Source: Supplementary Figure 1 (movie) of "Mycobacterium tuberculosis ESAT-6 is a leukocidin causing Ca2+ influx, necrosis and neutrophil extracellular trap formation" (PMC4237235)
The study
The authors take neutrophils from the blood of healthy volunteers, age them in culture for about 24 h, and test how they respond to ESAT-6, a protein secreted by Mycobacterium tuberculosis. They use recombinant ESAT-6 added to the medium; no bacteria are present.

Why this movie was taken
It follows calcium, surface phosphatidylserine and membrane integrity together in living aged neutrophils exposed to ESAT-6 (20 µg/ml in the matching figure; the movie's dose is not stated separately). Green is Fluo4, a calcium dye, brighter when calcium inside the cell rises. Purple/magenta is annexin V, which marks cells with phosphatidylserine on their outer surface. Red is propidium iodide, which stains DNA once the cell membrane is no longer intact. Single-panel confocal view with a printed clock, from about 17 s to 1 h 5 min, 169 frames (about 23 s apart on average). Whether clock zero is the moment of ESAT-6 addition is not stated. Scale bar 10 µm.

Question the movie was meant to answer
Do calcium and membrane integrity change in aged neutrophils exposed to ESAT-6, when, and in which cells?

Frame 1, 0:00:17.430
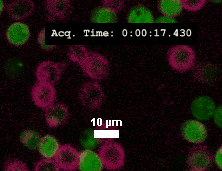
Neutrophils are short-lived cells that, without survival signals, begin apoptosis within about a day. A healthy one pumps calcium out of the cytosol and into stores, and flippases keep phosphatidylserine on the inner leaflet of its membrane. In apoptosis, scramblases expose that lipid, in the body an "eat me" signal to macrophages, while the membrane stays sealed. Sustained calcium overload can drive lipid scrambling and, if repair fails, rupture. The experiment asks whether ESAT-6, with no bacteria present, pushes these aged cells along that path, and which ones.

The population is already split. Many cells carry annexin V as a rim around a Fluo4-dim interior, so they have exposed phosphatidylserine, as expected after 24 h of ageing. Others fill with Fluo4 signal and bind little annexin V, so they are probably earlier in ageing; a few show both. Almost no cell shows propidium iodide in its nucleus, so the annexin V rims mark outer-leaflet lipid on intact, apoptotic cells rather than dye entering through broken membranes. All are rounded, without the polarised shape of crawling neutrophils.

Fluo4 brightness also depends on dye loading and retention, so the dim cells need not have lower calcium; changes within each cell will be more telling. ESAT-6 may already be present, so this is not a certain baseline.

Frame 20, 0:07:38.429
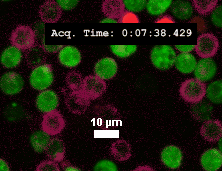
A few neutrophils now have leaky membranes, but the movie has not shown any of them rupture. Propidium iodide fills compact, rounded nuclei in cells that came into view after the field shifted and blurred at about 1.5 minutes. At least one still has annexin V around it, consistent with apoptotic cells that lost integrity during ageing, although very recent lysis is possible. The disturbance may be reagent being added, which is a guess. It changed which cells are in view, so the first frame is not a cell-by-cell baseline.

More Fluo4-bright cells occupy the field, but they arrive from outside or settle into focus, so their number does not demonstrate a calcium rise. Cells followed after the shift keep roughly their initial Fluo4 level. One large bright cell contains dye-excluding pockets, probably vacuoles or nuclear lobes, that rearrange without rupture. The annexin V-rimmed cells that can be followed still exclude propidium iodide, so lipid exposure alone has not led to lysis within these minutes.

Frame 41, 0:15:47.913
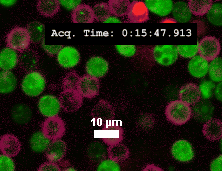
Calcium is probably starting to rise in neutrophils that already expose phosphatidylserine. Over these eight minutes the Fluo4 signal inside several sharply rimmed cells, among them the large one below the vacuolated cell and the one at the upper left of the field, grows by half to nearly double. Most Fluo4-bright, annexin V-low cells change by less than a fifth, so neither a general brightness drift nor dye loading explains the gain, and the rims stay sharp, which argues against focus. The rise is slow and starts from a dim level, so it looks like leak or entry slowly outrunning the pumps rather than a synchronous signalling spike. Other rimmed cells stay dark inside.

No cell that can be followed passes from intact to leaky, and rimmed cells exclude propidium iodide. Small Fluo4 spots that shift or flicker in rimmed cells could be local calcium or dye trapped in organelles. The large bright cell's dark pockets become rounder while its cytosol retains dye, favouring vacuoles over nuclear lobes.

A leaky cell shows its compact propidium iodide-filled nucleus inside an annexin V-positive body, supporting lysis after apoptosis, though it was already leaky earlier. An elongated stained body, probably debris, appears and leaves.

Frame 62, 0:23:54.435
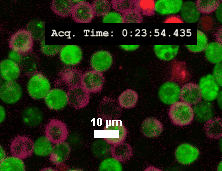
The calcium rise in lipid-exposing neutrophils continues and involves more cells. The rimmed cells that began brightening gain roughly another third to four-fifths in Fluo4 signal, two in the upper cluster join them, and the large rimmed cell below the vacuolated neutrophil now looks filled rather than hollow. Most bright annexin V-low cells rise by only about a tenth, so the response still tracks phosphatidylserine exposure. All the followed cells exclude propidium iodide, so calcium is climbing behind sealed membranes.

Focus explains some other gains. A Fluo4-positive cell below the vacuolated neutrophil widens as it brightens within about three minutes, then stays steady with a dimmer centre, probably its nucleus; small annexin V-positive cells sharpen the same way, so they are not new lipid exposure.

Beside the vacuolated cell, a diffuse propidium iodide haze gathers into a ragged cloud with no round cell body. It is probably loosened chromatin from an already lysed cell drifting into view, since no intact cell was seen to rupture there. DNA released as a neutrophil extracellular trap could look similar.

One strongly Fluo4-positive neutrophil becomes lumpy while excluding propidium iodide and showing no obvious annexin V rim. This may be early blebbing driven by cortical actomyosin, although its changing depth could exaggerate it.

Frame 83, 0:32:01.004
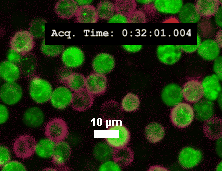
Calcium keeps climbing steadily in the neutrophils that already expose phosphatidylserine, now in most of the rimmed cells that can be followed. The large rimmed cell below the blebbing neutrophil, its rimmed upper neighbour, the cell at the upper left and those of the upper cluster gain another quarter to two-thirds in Fluo4 signal, while the cell beside the scale bar more than doubles and becomes the brightest. A small rimmed cell in the central cluster, dim before, fills in with Fluo4. Most bright annexin V-low cells rise by only about 5 to 15 percent, which argues against a general brightness change. The response is not confined to rimmed cells, however: one dim, annexin V-low cell with bright spots, at the left of the field, gains about half. Failing calcium pumps, leaking stores or entry across the membrane could each explain such a slow rise. A few rimmed cells remain dim.

The brightening cells still exclude propidium iodide, so the calcium rise precedes loss of membrane integrity. The lumpy neutrophil keeps changing its rounded lobes, strengthening the case for blebbing without rupture.

The propidium iodide cloud briefly becomes compact, spreads, then disappears, which favours drifting dead-cell material over an anchored extracellular trap.

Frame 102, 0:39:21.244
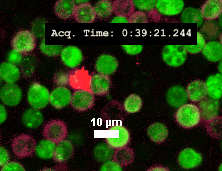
An apoptotic neutrophil in the central cluster ruptures, the first such event in a cell followed beforehand. Its annexin V-rimmed body gained Fluo4 signal over the previous ten minutes or so and excluded propidium iodide at 35:52; by 36:15 a ragged, propidium iodide-filled mass occupies its place and then stays put, with annexin V at its margin. Failure within 23 seconds fits abrupt membrane breakdown letting dye reach loosened DNA, while Fluo4 would leak out. Landing debris is unlikely, because the stained body beside the clock is still there when the mass appears. The prior gain makes calcium loading before lysis likely, although a blurred neighbour overlaps part of the cell; no sharp final surge is resolved.

The rimmed neighbour below was dim and creeping upward. Its Fluo4 signal starts to climb about three times faster as its neighbour breaks, and doubles within three minutes without becoming leaky. A second touching cell, to the right, speeds up only slightly, so contents spilled by the dead cell are a possible trigger but coincidence is too.

The rimmed cell below the blebbing neutrophil, the small rounded cell and other rimmed cells brighten further. The vacuolated neutrophil's pockets become more distinct, yet its membrane holds.

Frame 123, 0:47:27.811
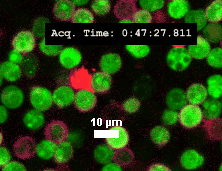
Calcium loading keeps advancing among the neutrophils that already expose phosphatidylserine. The annexin V-rimmed cell below the ruptured one gains further at a slower pace, and the cell at the upper left, those of the upper cluster and the one touching the right side of the ruptured cell continue their steady climb with sharp outlines. The two brightest rimmed cells level off, though they are near the top of the display range. The spotted annexin V-low cell also keeps rising. All these exclude propidium iodide, and a few rimmed cells stay dim, so calcium gain is neither universal nor immediately lytic. The small rounded cell peaks, then dims and narrows, which fits leaving focus at least as well as calcium recovery.

The ruptured cell's propidium iodide-filled remains persist in place with small fragments at the edge, as expected for lysis on the spot. A stained body emerges above the vacuolated neutrophil by about 41:40; a similar body had slid behind the clock from the other side some five minutes earlier, so this is probably the same long-dead cell drifting, not a new rupture. A faint stained haze lies across an annexin V-positive cell at the field's edge; early leakage or overlapping dead-cell material could explain it.

The Fluo4-positive cell appearing beside the bright rimmed neutrophil widens and sharpens, as if settling into focus. The vacuolated and lobed neutrophils remain sealed.

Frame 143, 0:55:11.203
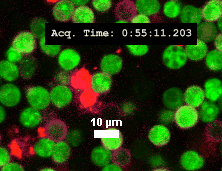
Calcium loading now leads into lysis in a second followed neutrophil. The annexin V-rimmed cell below the first ruptured one fills with Fluo4 signal until 53:38, having risen roughly fourfold since just before its neighbour broke. At 54:01 it is about 15 percent dimmer, and at 54:25 its Fluo4 is gone and a compact, rounded propidium iodide-filled nucleus stands in its place, with annexin V-positive material spread beside it. The dimming probably reflects Fluo4 or calcium escaping through an early breach, with dye then reaching DNA that was still condensed. Sustained calcium could weaken the membrane through calpains or mitochondrial failure, but the movie shows order, not cause.

A dim, rimmed cell in the lower cluster follows. Its weak interior Fluo4 nearly doubles over the last few minutes before 54:25, it is intact at 54:48, and by 55:11 scattered propidium iodide-positive fragments replace it, probably apoptotic nuclear pieces released by rupture. Lysis therefore does not require a high or long calcium load.

The lipid-exposing cell beyond the scale bar also brightens, still sealed. The edge cell again has a rim around an unstained interior while the stained haze now lies beside it, so its earlier stain was probably dead-cell material overlapping it. Annexin V-low neighbours, including the vacuolated cell, remain intact. A stained body that enters at the upper edge was not followed beforehand.

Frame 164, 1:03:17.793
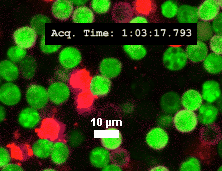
Lysis is continuing, now in two more neutrophils by different routes. At the upper edge, a strongly Fluo4-positive cell with little obvious annexin V holds steady until about 58:16, then loses over half its Fluo4 signal by 1:00:12. A faint, diffuse propidium iodide stain follows at 1:00:35 and bright stain at 1:00:58. Small-molecule dye probably escaped through a limited breach for a minute or more before the membrane gave way. Lysis is therefore not confined to strongly rimmed cells, although an annexin V haze beside it makes prior lipid exposure uncertain.

The annexin V-rimmed cell in the lower cluster keeps a Fluo4-dim, propidium iodide-free interior through 1:00:58, with only a slight final gain. At 1:01:21 a broad propidium iodide-filled mass with an annexin V crescent occupies its place. The mass is much larger than the fragment beside the cell, so rupture is likelier than debris sliding over it. A calcium surge shorter than 23 seconds could have been missed.

The chromatin loosens after the breach: the stained area of the second central cell grows by about 40 percent in the minutes after its rupture, and the lower cell's grows by a third within two minutes.

The calcium-bright cells beside the scale bar and below the lobed neutrophil remain sealed, so high calcium does not promptly mean rupture.

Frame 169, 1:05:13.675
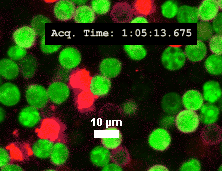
Lysis does not visibly spread to another neutrophil in these last two minutes, so membrane failure remains sporadic. The ruptured cells, including the one at the upper edge, keep propidium iodide-bright remains in place, as expected when dye stays bound to exposed DNA and the breach is not repaired. The calcium-bright, annexin V-rimmed cells beside the scale bar and below the lobed neutrophil still exclude propidium iodide, as do several Fluo4-dim rimmed cells. The vacuolated cell's pockets keep shifting inside a sealed membrane.

A small, blurred cell near the centre gains some Fluo4 signal, while a dim cell to the right of the lower lysed remains and a diffuse propidium iodide haze fade. These probably reflect changing depth.

Over the hour, calcium rose gradually in most lipid-exposing neutrophils, often four- to tenfold on this display, and in a few that bind little annexin V, while most cells that began Fluo4-bright gained far less. Lysis was rarer, sudden and unsynchronised, and followed a marked calcium gain in only some cells. Without untreated aged cells alongside, the movie cannot separate ESAT-6's effect from continued ageing.

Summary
Aged neutrophils begin the movie at different stages of apoptosis. Many already expose phosphatidylserine behind sealed membranes, while others retain Fluo4 with little annexin V; a few soon seen are already leaky. The field shifts at about 1.5 minutes, so cells can be followed only afterwards. Between about 8 and 16 minutes Fluo4 begins a slow, steady rise in several annexin V-rimmed cells, and by 32 minutes most followed rimmed cells take part, probably as calcium entry or store leakage outruns pumping. By 55 minutes many are four- to tenfold brighter on this display. Most cells that began Fluo4-bright and annexin V-low gain only a fifth to a half, but a few dim annexin V-low cells rise too.

Membrane failure is rarer and sudden. A central apoptotic cell ruptures between 35:52 and 36:15. Its rimmed neighbour below then gains Fluo4 faster, dims at 54:01 and is leaky at 54:25. A dim rimmed cell fragments by 55:11, and two more cells become leaky by 1:00:58 and 1:01:21. Several calcium-bright cells remain sealed at 1:05:13.

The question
Partly. Calcium probably rises gradually in most phosphatidylserine-exposing neutrophils, from roughly 8 to 16 minutes onwards; comparing 15:47, 39:21 and 55:11 shows this in the cell touching the right side of the first ruptured one. Membrane integrity fails in about five followed cells, from 36:15 onwards (39:21, 55:11 and 1:05:13 show the remains), mostly annexin V-positive. A marked calcium gain precedes lysis in the second central cell and probably the first; two dim cells lyse after only small gains, and the upper-edge cell loses Fluo4 just before. Steady neighbours and sharp rims make a general brightness or focus artefact unlikely, but unratioed Fluo4 cannot give calcium levels. Without untreated aged cells or a known addition time, the movie cannot attribute these changes to ESAT-6.

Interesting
First, several calcium-bright, annexin V-positive cells stay sealed for tens of minutes. They may lack a downstream trigger, or calcium may be supporting repair: in other apoptotic cells, calcium entry recruits membrane repair and delays secondary lysis [PMC13631255]. I am fairly sure of the pattern, not the cause. Ratiometric calcium imaging with calpain or repair inhibitors, followed until lysis, could test this.

Second, the second central cell's nucleus is compact when propidium iodide first enters, and its stained area then grows by about 40 percent; the lower lysed cell behaves similarly. In neutrophils stimulated to make extracellular traps, chromatin swells inside the cell before the membrane breaks [PMC6138659], so here loosening may partly follow lysis. I am moderately sure; increasing stain and focal depth contribute. Z-stacks with a permeant DNA dye and staining for citrullinated histone H3 and elastase could test for trap-like release.

Third, the rimmed cell touching the first ruptured one speeds up its Fluo4 gain about threefold as that neighbour breaks, and lyses about 18 minutes later, while another touching cell barely speeds up and survives. Released proteases or histones might injure neighbours, but chance is quite possible with so few events. Targeted laser lysis of single cells, sparse plating and protease or histone blockade could test this.

